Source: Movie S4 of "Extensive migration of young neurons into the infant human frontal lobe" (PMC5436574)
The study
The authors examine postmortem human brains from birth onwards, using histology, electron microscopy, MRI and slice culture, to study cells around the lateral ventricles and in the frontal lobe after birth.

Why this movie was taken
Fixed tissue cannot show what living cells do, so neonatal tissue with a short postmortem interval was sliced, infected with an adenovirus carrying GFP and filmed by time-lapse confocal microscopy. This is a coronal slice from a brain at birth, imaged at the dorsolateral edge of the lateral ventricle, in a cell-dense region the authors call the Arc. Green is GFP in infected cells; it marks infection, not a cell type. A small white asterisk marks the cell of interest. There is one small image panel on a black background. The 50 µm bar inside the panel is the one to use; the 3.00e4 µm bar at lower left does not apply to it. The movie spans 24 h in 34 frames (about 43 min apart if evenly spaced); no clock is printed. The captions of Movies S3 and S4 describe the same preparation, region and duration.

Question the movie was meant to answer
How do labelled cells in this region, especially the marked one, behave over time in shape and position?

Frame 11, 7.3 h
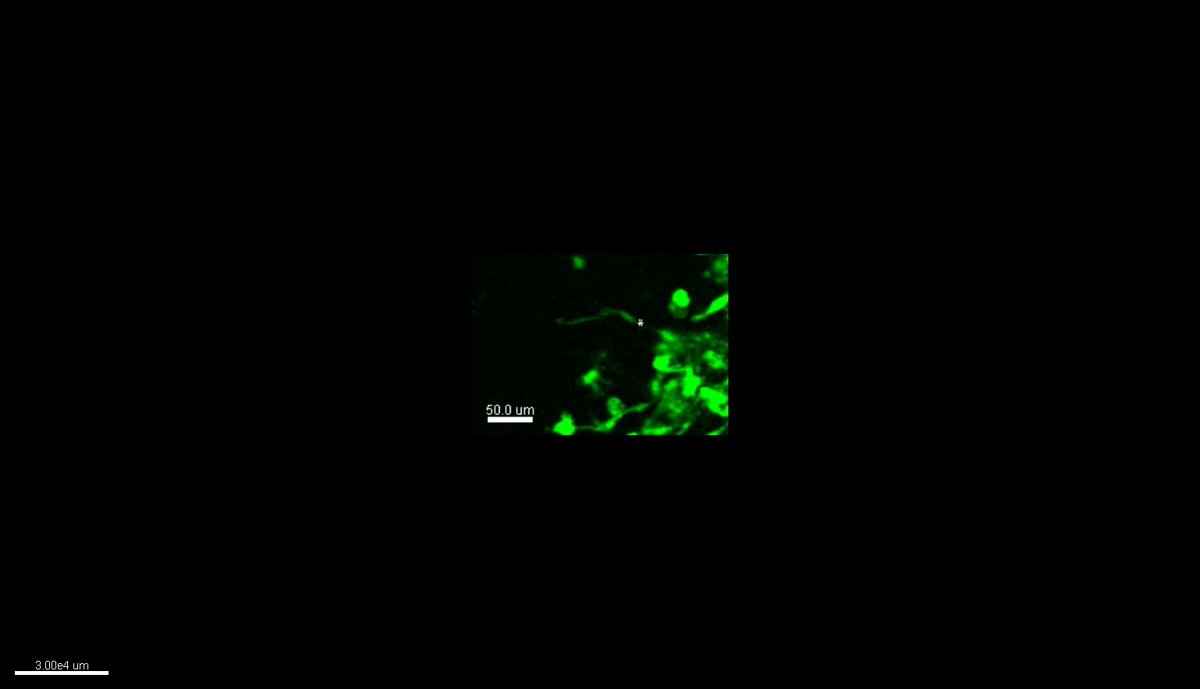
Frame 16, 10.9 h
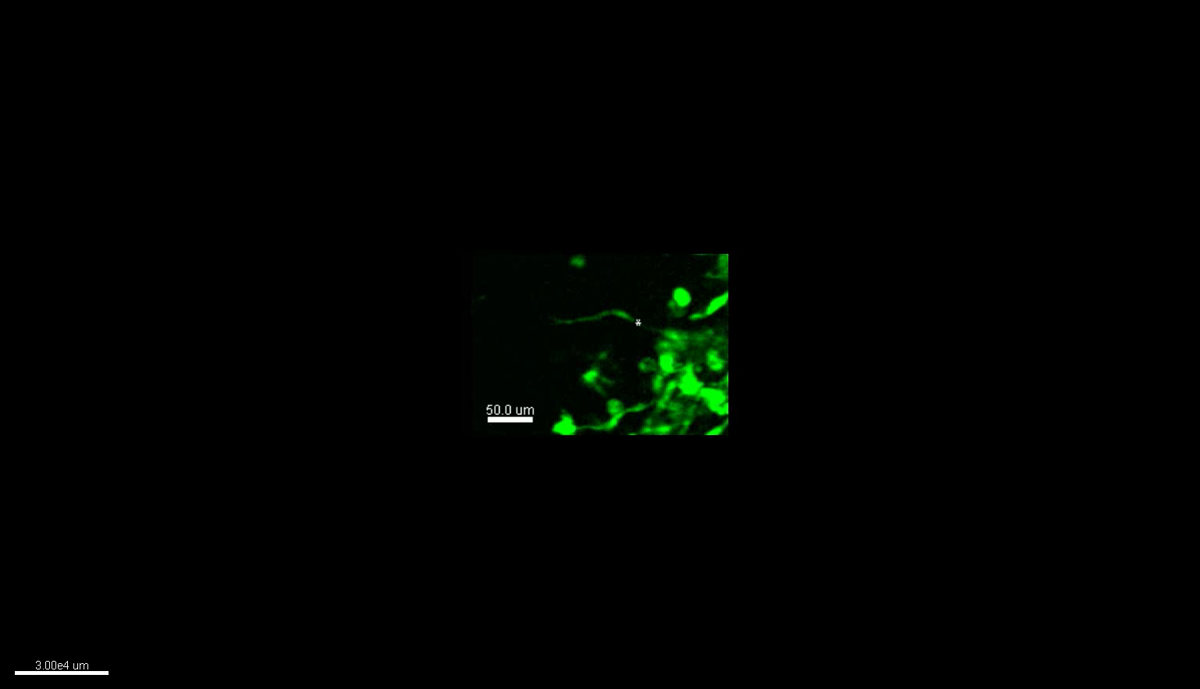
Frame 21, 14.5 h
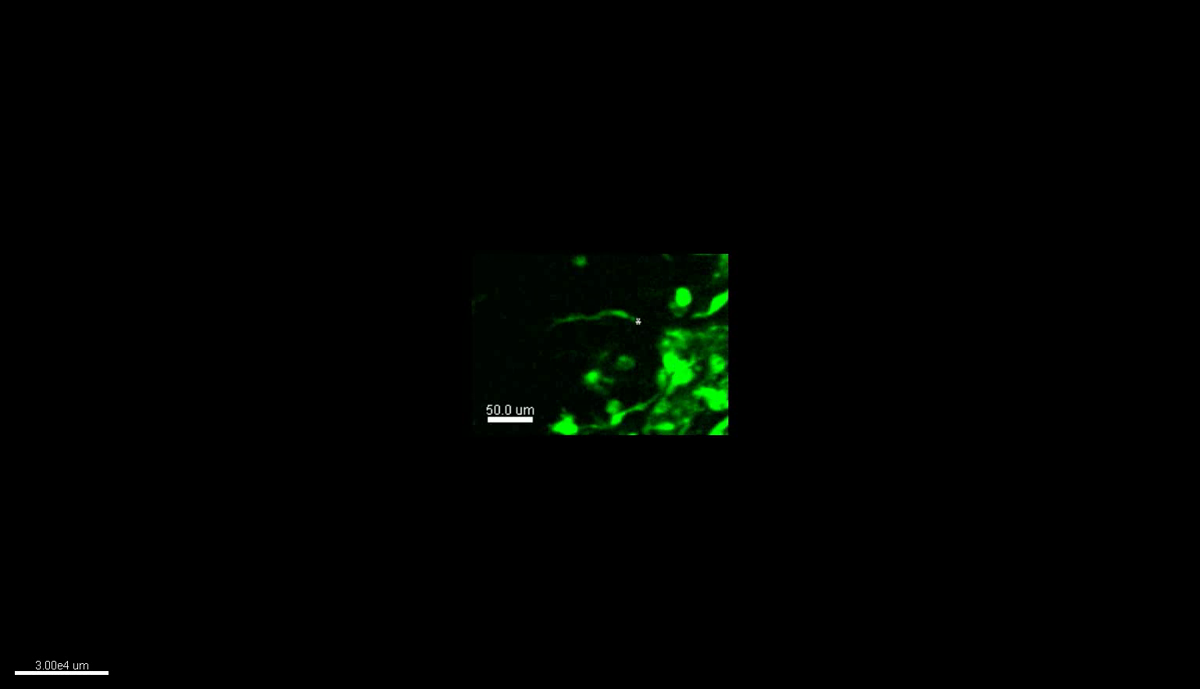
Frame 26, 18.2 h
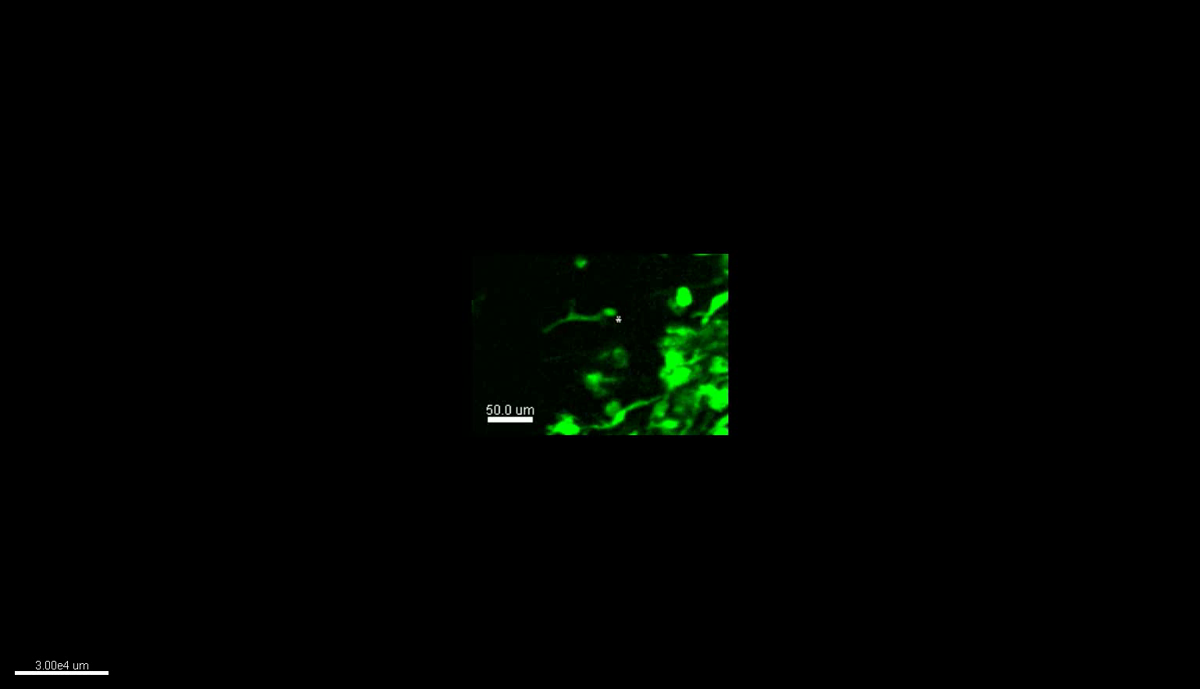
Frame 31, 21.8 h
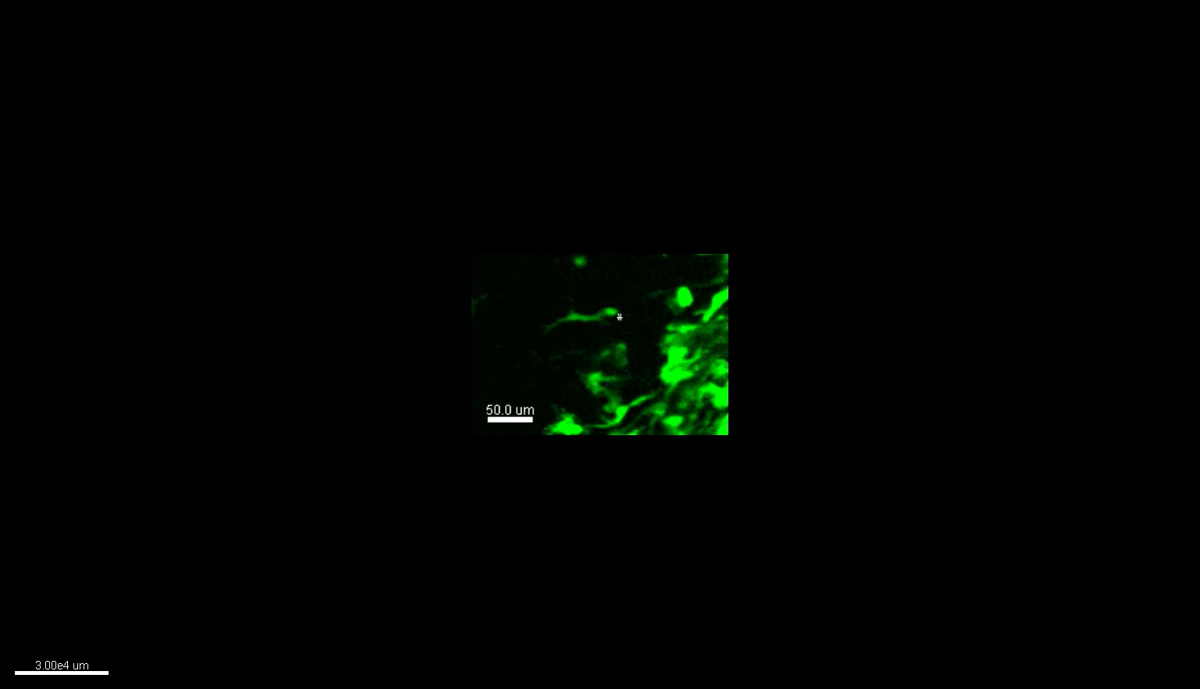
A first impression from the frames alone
The long pause ends just after the rear tether disappears, so the tether may have been the brake. Seen: a thin thread joins the marked cell's rear to the cluster through the hours of rest. It is last visible at 13.8 h and missing at 14.5 h. From about 15.3 h the tail is drawn in and the soma advances. The first step ended with the thread in place, and the second step is dominated by the rear. Inference: an adherent trailing process may hold the soma under tension, and its release may permit the next step. The long rest would then reflect a slow detachment and not slow actomyosin cycles. The focus appears to change at 14.5 h, and this is one event in one cell.

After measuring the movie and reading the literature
Tether loss coincides with an image jump
In one migrating newborn-brain neuron a thin rear thread vanishes just before the cell's second step, but in the same frame the image around it changes abruptly, probably because the microscope stack was repositioned, and the cell both moved with the thread in view and later rested without it, so the movie does not show that the thread was a brake.

What could not be tested comes first: no z-stacks, no cut thread, no second cell with a clear thread loss. The claim rests on one event in one cell, and 0 of 2 other movies opened repeat it.

The marked neuron leaves a dense cluster in two steps. In the first (frames 9-13) its rear advances about 12 µm and a thin thread becomes visible behind it. The thread is real: 11-22 grey levels above background through frame 20, against at most 4 for a blank control. At frame 21 it is gone. Adding the earlier thread back shows that a half-strength one would be seen, though one below a quarter strength would not. The main second step follows in frames 22-26, soma 11 and rear 14 µm. The first reader's order of events is in the pixels.

The timing is confounded. Of 33 frame intervals, 20->21 has the largest overall change (z 9.2). In that frame the leading process thickens and doubles in signal, and a process beside another cell appears. Methods state that z-stacks were repositioned every 6-8 h. The likeliest reading, about 0.6, is that the imaged volume changed and the thread left it.

Several measurements weaken that reading. The jump is strong in the upper right and absent in the empty upper left; 33->34 is similar there. Most changing pixels brightened, and dimming was no commoner than usual, so the lost thread is an exception. Repositioning every 6-8 h should give two or more jumps in 24 h, and only one or two stand out. A real retraction at that time keeps about 0.25.

Either way the brake is not supported. The first step ran with the thread trailing, and the soma crept about 1 µm/h while tethered. The stillest period, frames 26-34, had no visible thread (0.03 µm/h; -0.08 to +0.24 across landmark choices). If imaging hid the thread, that rest may have been tethered, but then no release was observed; if the loss was real, the rest was untethered. One neighbour moved and slowed on its own schedule, so steps were not slice-wide in the two cells compared.

The source paper reports trailing-process retraction with nucleokinesis; Fig. 3 shows the S2 cell, not this one, and the supplementary legends read describe no time-lapse. Shieh et al. is the nearest known result and tests rear release by perturbation; PMC7490296 reviews it. Nothing beyond an unproven single case would be new. At the stated 25-min interval 34 frames span 14 h, so all hourly rates are nominal.

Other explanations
(1) Real retraction or breakage near 14 h as part or consequence of the step: about 0.25. For: thread lost while most of the image brightened; step follows; the paper reports trailing-process retraction. Against: no shortening end, loss in one interval at the jump.
(2) Tether as brake whose release permits the step: about 0.06. For: order, loss f21 then main step f22-26 (1 of 1). Against: first step ran with the thread trailing; soma crept about 1 µm/h while tethered; 5.8 h rest without visible thread. Only the narrow claim that release permitted this one step is left.
(3) Step timing set by a slice-wide event or by the repositioning itself: about 0.05. Against: one neighbouring soma moved about 30 µm earlier, f14-20, and had nearly stopped by f24.
(4) Thread belongs to a cluster cell: about 0.1, not exclusive of the others. For: one channel, merges with a saturated cluster. Against: aligned with the rear and appears as the soma leaves.

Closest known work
Nearest: PMC3062553 Shieh et al. 2011 (opened, passages): blocking dynamin in SVZ neurons leaves trailing tails, puts adhesion proteins at the rear and impairs soma movement. Same idea of rear release permitting soma advance, tested by perturbation; differs in species and in having no single thread-loss time. What would be new here is only the case, human neonatal Arc, one cell, and it is not established.
PMC7490296 (opened, passages): review; lower rear/soma adhesion helps translocation, moving somas detach first when pulled, cutting the leading process arrests the soma.
PMC11790904 (opened, passages): leading-process tension activates rear actomyosin; another trigger.
PMC7642122 (opened, passages): mouse interneuron pauses about 31 min.
PMC12321571 (opened, passages): piglet Arc slices, 7.5-8.8 µm/h, 25-min intervals; no trailing-process claim found.
PMC2440755 (opened, passages): short trailing process in migrating cortical neurons; no tether test.
PMC5436574 (source, opened, passages): trailing-process retraction reported.

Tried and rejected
First crop missed the panel, which sits at x 474-727, y 254-435 (discarded). Noise hiding an unchanged thread: rejected by adding it back. Bleaching: cell signal rises. Lateral drift: +1 to +4 px, opposite to soma advance; slopes hold for every landmark choice. Uniform gain rise: would brighten the thread, so cannot explain its loss. My own stronger claim of one whole-image jump was narrowed after region tests. Tracker unreliable before f9, not used there. S2 tested as second case: no loss-then-step order. S3 not testable.

